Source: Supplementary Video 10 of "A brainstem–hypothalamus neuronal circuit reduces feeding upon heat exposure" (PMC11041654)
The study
The authors ask whether tanycytes, cells lining the wall of the brain's third ventricle with a basal process reaching into the hypothalamus, take part in the response of mice to acute heat, and whether neurons signal to them.

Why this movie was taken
It is the baseline recording, before 50 mM KCl (used to depolarise excitable cells) is washed over the slice; the KCl recording is a separate movie. It shows a living coronal hypothalamic slice (about 300 µm) from an adult male Rax-CreERT2::PC-G5-tdT mouse, in which tamoxifen switches on the calcium sensor GCaMP5g (brighter when calcium rises) and tdTomato in tanycytes. The slice is superfused with artificial cerebrospinal fluid. Single confocal plane, 20x objective, one panel, GCaMP5g signal only. The false colours appear to run from black and blue (low) through magenta to red (high), but no colour key is given. Frames are 600 ms apart (150 frames, about 90 s if none were dropped); playback 50 fps. No clock or scale bar; no structure is labelled.

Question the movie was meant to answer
What does the calcium signal in tanycytes do over time without added stimulation, and where?

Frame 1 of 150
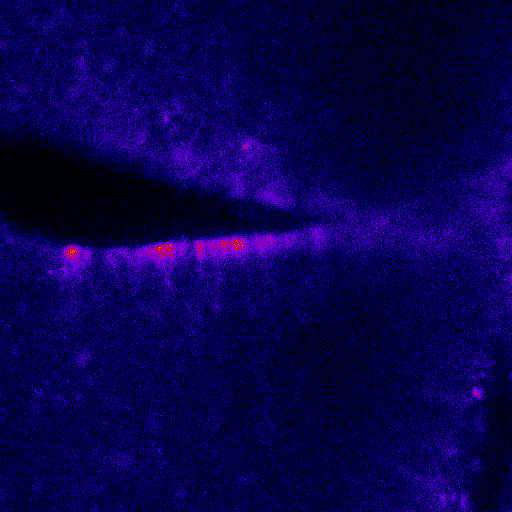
Tanycytes line the third ventricle, with their cell bodies facing the cerebrospinal fluid and a single basal process reaching into the hypothalamus, so they can exchange signals with both fluid and neurons. In other work, stimulated tanycytes raise calcium by letting it enter and by releasing it from internal stores, and the rise spreads along the wall as released ATP diffuses to P2Y1 receptors on neighbours [PMC5363357]. Connexin 43 gap junctions also couple the cells, but whether they carry calcium waves was unsettled [PMC6275304]. This recording asks what calcium does unprompted, the reference for the later KCl depolarisation, which could act on tanycytes directly or through transmitter released by neurons.

The ventricle is the unlabelled wedge, narrowing probably toward its floor and the median eminence, with the slice's outer edge beyond. Along one wall, tanycyte bodies form a nearly continuous band of GCaMP5g signal hugging the lumen, with one isolated bright cell and a few bright clusters among dimmer neighbours. Faint strands running from the band into the tissue are probably the basal processes. The opposite wall is weaker and more diffuse, perhaps because fewer cells there recombined or lie in the focal plane.

Tanycytes therefore start out unequal, but one frame cannot tell whether the bright ones have raised calcium or simply more sensor. Changes over time within the same cell will separate these only if calcium moves.

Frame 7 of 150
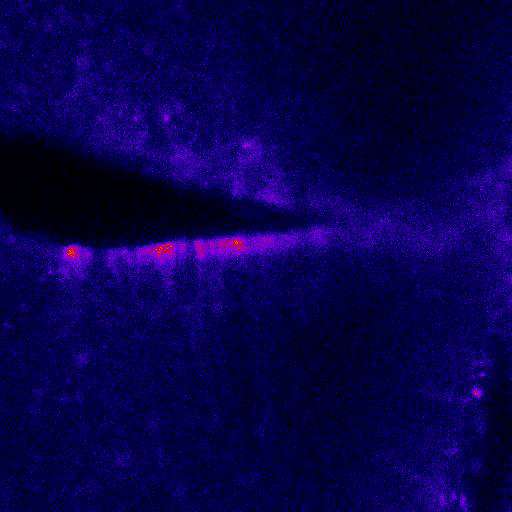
Tanycyte bodies along the well-labelled wall hold their calcium steady over these 3.6 seconds. The isolated bright cell and the bright clusters keep their rank over their dimmer neighbours, and no rise passes from cell to cell or down the faint strands that are probably basal processes.

The clearest event lies far from the ventricle: a bright spot near the slice's outer edge nearly doubles its GCaMP5g signal about 2.4 seconds in and is almost back to its starting level a second later. The surrounding tissue does not follow. A tanycyte process ending there, or a damaged cell at the cut edge, could be letting in a brief pulse of calcium, though a small tilt or shift of the loose edge could look similar. Two tiny spots in the tissue behind the opposite wall also brighten for a single frame each.

The stable differences among cell bodies fit unequal amounts of sensor or different resting calcium levels; cells stressed by slicing could also sit high. Calcium events in glia often last seconds to tens of seconds in other work, so this stretch rules out a fast, widespread burst but is too short to call the tanycytes silent.

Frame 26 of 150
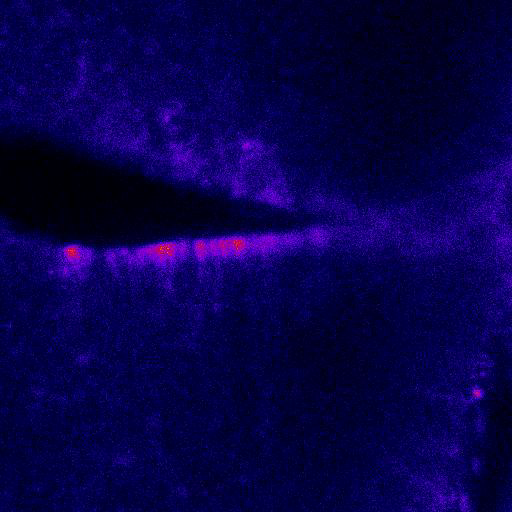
Tanycytes along the well-labelled wall still hold their calcium steady, now through the first 15 seconds. The isolated bright cell and the bright clusters keep their rank, and the probable basal processes carry no travelling rise. This makes it less likely that the bright cells are simply caught mid-transient. A lasting difference in sensor content or resting calcium fits better, though a slow plateau could still look flat.

The activity lies in the tissue behind the opposite wall. There, a small spot that is visible throughout nearly doubles its GCaMP5g signal about 3.5 seconds into the interval and is back near its starting level about a second later. Toward the end of the interval a second place, closer to the ventricle, climbs by about 40% over a second or two, and a few fainter spots blink for single frames. Neighbours do not follow either one.

The first pulse is far above the noise of that tissue, and its surroundings stay unchanged, so a calcium release or entry confined to a process or part of one cell is the likelier reading. A local movement of that structure through the focal plane remains possible, because tdTomato is not shown.

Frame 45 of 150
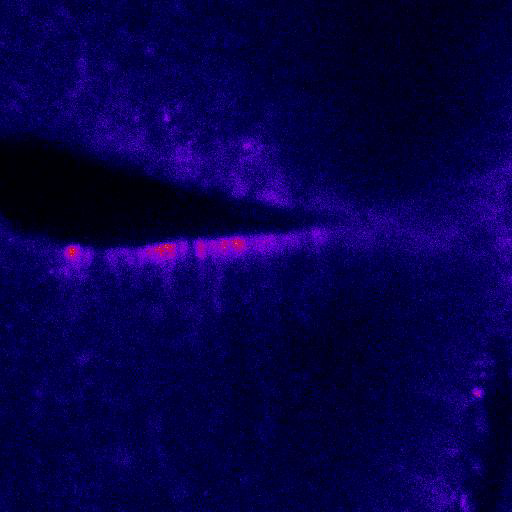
Tanycyte cell bodies still hold their calcium steady, now through about 26 seconds. The isolated bright cell and the clusters keep their rank, and no rise recruits their neighbours. Whatever gap junctions or local transmitter release exist in this slice, neither is driving a visible coordinated response along the wall. This further favours lasting differences in sensor content or resting calcium, without separating the two.

The tissue behind the opposite wall is livelier. Four small spots there blink at different moments in the second half of the interval, each for about one frame. Two of them, including the place nearer the ventricle that rose just before this interval, have brightened before, which favours fixed structures that pulse over scattered noise. The spot that nearly doubled earlier does not repeat here.

Among the probable basal processes of the well-labelled wall, a small spot well away from the cell bodies brightens about 8 seconds into the interval and is gone by the next frame, while the cell bodies stay flat. It is weaker than the pulses across the ventricle. It could be a calcium rise confined to one process, but a single faint blink could equally be noise or a small focus shift.

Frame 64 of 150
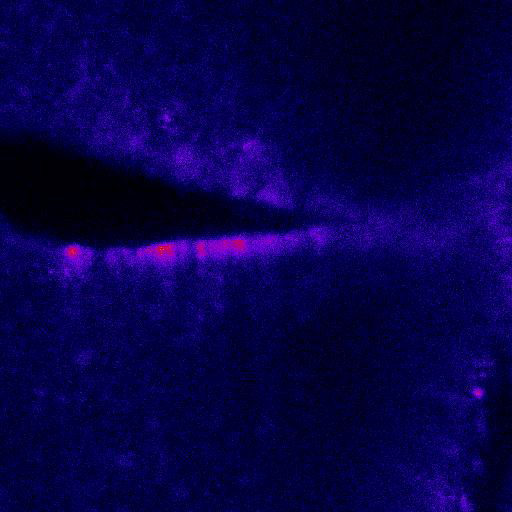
Tanycyte cell bodies show no calcium event over these 11 seconds, so the well-labelled wall has now stayed quiet for about 38 seconds. The isolated bright cell and the clusters keep their rank but dim by a few percent, continuing a slow fall since the start. The dimmer tissue around them fades too, so bleaching or slow loss of focus explains this better than a fall in calcium.

Behind the opposite wall, the local blinks go on. The place nearer the ventricle brightens again within the first second. About 6.5 seconds in, a deeper spot that had blinked faintly before nearly doubles for one frame. About 10 seconds in, another deep spot more than doubles and vanishes by the next frame, the strongest event of this stretch. A pulse that brief is short for calcium in a glial cell body and points, if it is calcium, to a tiny volume such as a thin process, where pumps clear it fast. The probable basal processes of the well-labelled wall show no convincing repeat of their earlier spot.

The cell bodies probably balance calcium entry and release with pumping and reuptake, with too little spontaneous input to tip them. Steady signal does not show that they are responsive, because healthy resting cells and unresponsive ones could look alike here; the KCl recording can test that.

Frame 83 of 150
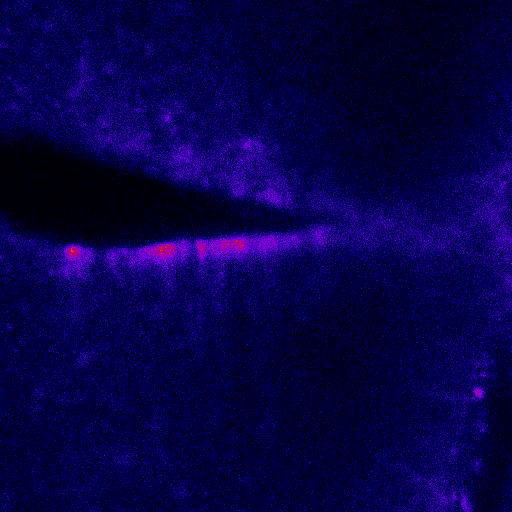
Tanycytes again show no clear calcium change in their cell bodies, so the well-labelled wall has now stayed quiet for about 49 seconds, more than half the recording. The isolated bright cell and the clusters keep their rank and end only about 1 to 2% dimmer, in step with the tissue around them. That shared, gradual loss fits slow bleaching or focus drift, not a calcium fall in particular cells.

The probable basal processes hold their signal to within small fluctuations, with no rise travelling along any strand, so nothing is passing between the cell bodies and the tissue they reach into.

This is also the quietest stretch so far behind the opposite wall. The place nearer the ventricle rises weakly in the first few seconds. Near the end, two deep spots brighten faintly for single frames, one at and one close to places that pulsed in the previous interval. Weak repeats at known places fit small calcium pulses in fixed processes, but each alone is close to the noise. Nothing here suggests that spontaneous input is recruiting tanycytes together.

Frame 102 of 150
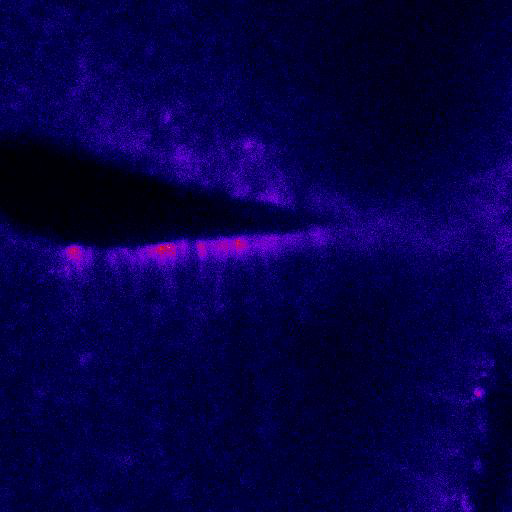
Tanycyte bodies still hold their calcium steady, and the well-labelled wall has now passed about 61 seconds without one rising and falling. The isolated bright cell and the clusters keep their rank. The probable basal processes change only slightly, with nothing travelling along them.

Behind the opposite wall, places that pulsed earlier pulse again. A deep spot brightens about 3 seconds in; a second one doubles its GCaMP5g signal about a second later and fades over two frames; then the small persistent spot that nearly doubled in the first seconds of the recording rises by about 40% for one frame. They fire at different moments, so they look independent, and the cells around them do not follow. Repeats at fixed places make chance noise unlikely. Glial processes elsewhere show such confined calcium pulses at rest, in astrocytes through mitochondrial release or entry by TRP channels [PMC8533159]; whether that applies here is a guess.

Beyond the narrow end of the ventricle, the tissue carries a faint, diffuse signal reaching toward the slice's edge. It probably comes from tanycytes or their processes lying partly out of focus, and no slow wave spreads through it.

A minute of quiet in the visible cell bodies argues against frequent, large spontaneous events there. Events that come only every few minutes could still be missed.

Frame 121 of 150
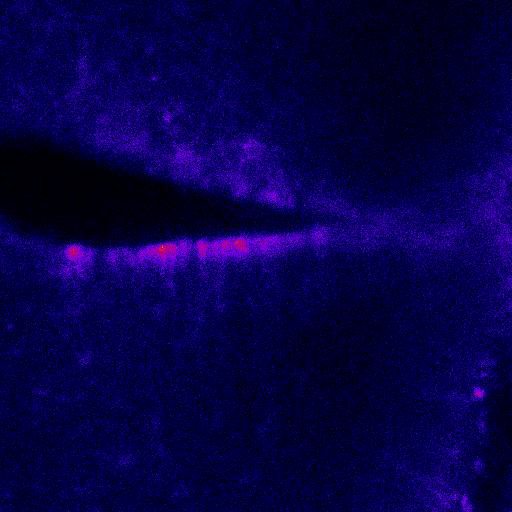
Tanycyte bodies keep their calcium steady through about 72 seconds. The isolated bright cell and the clusters hold their rank while fading slowly with the rest of the tissue, and no cell body along the well-labelled wall rises and falls. Nothing travels along the probable basal processes.

In the tissue deep behind the opposite wall, the spot that pulsed in the previous interval pulses again: it rises by more than half about 9 seconds into the interval, fades, and is up again at the end, 2.4 seconds later. Another spot, nearer the ventricle, repeats its own single-frame blink just before. The bright spot near the slice's outer edge also rises by about a third, several seconds earlier. The cells nearer the ventricle follow none of these. Repeated pulses at one place, in intervals without an edge flare, fit calcium released or admitted in a thin process better than a shift of the whole slice.

These pulses stay scattered and confined, so they give no sign of a shared input to the tanycytes. The steady cell bodies also make a usable baseline: a sustained rise across many of them under KCl would stand out clearly.

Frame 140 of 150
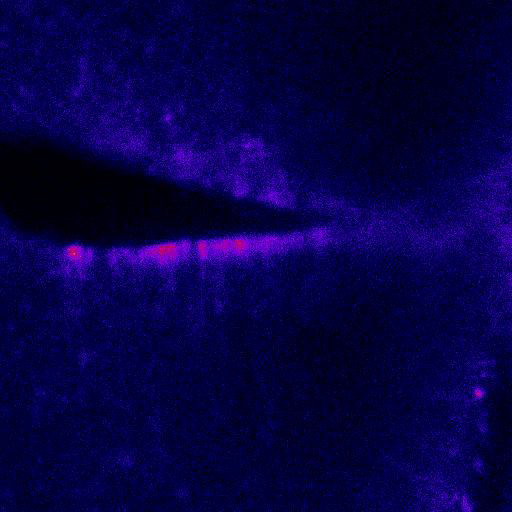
Tanycyte cell bodies along the well-labelled wall still hold their calcium steady, now through about 83 seconds. The isolated bright cell and the clusters keep their rank, and nothing travels along the probable basal processes.

The spot deep behind the opposite wall stays the best-supported pulsing place. It fades within a second or so and brightens again, more weakly, about 6 seconds after its earlier appearance. The bright spot near the slice's outer edge roughly doubles at nearly the same moment, its second such flare of the recording. The two have otherwise pulsed apart, so a shared focus shift is not needed to explain them, and the coincidence is probably chance.

About 8 seconds into the interval, the tissue just beside the small persistent spot nearly doubles for one frame, and a deeper spot that had more than doubled earlier brightens in the same frame. A second later, the place nearer the ventricle that had risen several times in the first half of the recording blinks once more. These are repeats at known places, as expected if a few fixed processes pulse with calcium now and then.

Neighbouring cells follow none of them, so spontaneous activity here stays local and does not recruit the tanycyte layer.

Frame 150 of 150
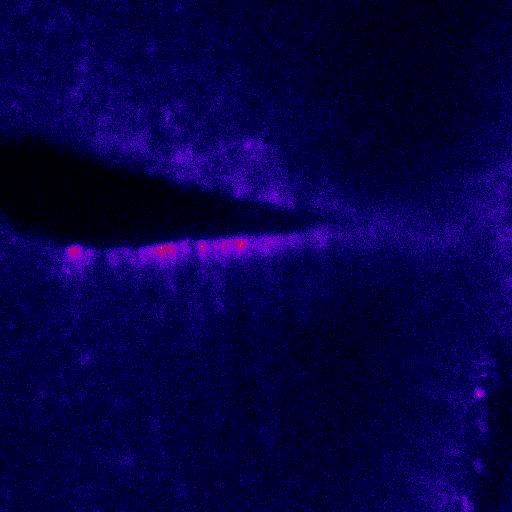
Tanycytes end the recording with no cell body along the well-labelled wall having shown a clear calcium rise in about 89 seconds. Over these last 6 seconds the isolated bright cell and the clusters keep their rank, the probable basal processes stay faint with nothing travelling along them, and the tissue behind the opposite wall is quiet, with at most a weak flicker at the deep spot that had pulsed repeatedly. The small persistent spot nearer the ventricle there stays visible and softens at the end. It is probably a labelled cell or process, and its earlier brief rises stand out because its resting signal is so even.

The wall cells finish roughly 10 to 15% dimmer than they started, but deep unlabelled tissue has faded about as much, so bleaching and slow focus drift explain this better than falling calcium.

Without stimulation, then, tanycyte bodies in this plane show steady calcium, while a few fixed spots behind one wall and at the slice edge pulse briefly and independently. Slicing cuts many long-range inputs, so this quiet may not describe the intact brain, and GCaMP5g could miss small rises. If KCl raises calcium in the cell bodies, spontaneous activity of this size would not explain it, but KCl alone could not separate direct depolarisation of tanycytes from transmitter released by neurons.

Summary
Tanycytes line the third ventricle, with cell bodies against the cerebrospinal fluid and basal processes reaching into the hypothalamus. In other work, stimulated tanycytes raise calcium and spread the rise by releasing ATP onto their neighbours' P2Y1 receptors [PMC5363357]. Here, without added stimulation, the cell bodies along the well-labelled wall showed no calcium event for about 89 seconds. One isolated bright cell and several clusters stayed brighter than their neighbours throughout. All dimmed by roughly 10 to 15%, but so did deep tissue without labelled cells, which points to bleaching and slow focus drift. No rise passed between cells or along the faint strands that are probably basal processes.

Activity was local. Behind the opposite wall, several small fixed spots pulsed for about 0.6 to 1.2 seconds, some nearly doubling or more, for example near 7, 37, 53 and 80 seconds. One deep spot pulsed near 33, 53, 70, 72 and 78 seconds. A bright spot near the slice's outer edge flared near 2 and 77 seconds. A single weak blink near 23 seconds lay in the path of the basal processes. None recruited neighbours. Calcium entry and release in the cell bodies were probably balanced by pumping and reuptake.

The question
Without added stimulation, calcium in tanycyte bodies stays nearly constant, and the steady signal lies mainly along one ventricular wall. Frames 1, 26, 83, 121 and 150 show the same bright cells holding their rank. Spontaneous changes are limited to small spots, mostly behind the opposite wall, as in frames 13, 62, 90 and 135, and at the slice edge in frames 5 and 130.

The movie answers clearly for large or spreading events in visible cell bodies over 90 seconds, but only partly overall: rare events and cells outside this plane could be missed, and the spots cannot be assigned to tanycytes with certainty. It cannot itself show that the cells are responsive. In the study's KCl recording, which shows what looks like the same slice, the isolated cell fluctuates several times more, by up to about 30%, despite greater drift, so its quiet here is not simply a dead or saturated cell.

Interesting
First, neighbouring tanycytes differ lastingly in GCaMP5g signal. The difference is certain, its cause is not: unequal sensor, different resting calcium, or slicing damage. Dividing by tdTomato would partly correct for expression; fluorescence-lifetime calcium imaging would measure resting calcium, and a viability dye would expose damage.

Second, fixed spots behind the opposite wall pulse repeatedly and, as far as their timing shows, independently. They could be local calcium microdomains in thin processes, as astrocytes show at rest through mitochondrial release or TRP channel entry [PMC8533159]. Confidence that they are real local brightenings is good: they cluster in one tissue, repeat at the same places and are not matched by focus changes in the wall. That they are tanycyte calcium is less sure. Faster volumetric imaging with tdTomato as a focus control, then blocking neuronal firing or store release, would test it.

Third, one bright spot near the slice's outer edge, far from the ventricle, twice rose to nearly double. An ending of a basal process is possible, but so is a damaged cell or movement of the loose edge; steady autofluorescence alone would not flare. Tracing tdTomato and staining for vimentin and vessels would distinguish these.

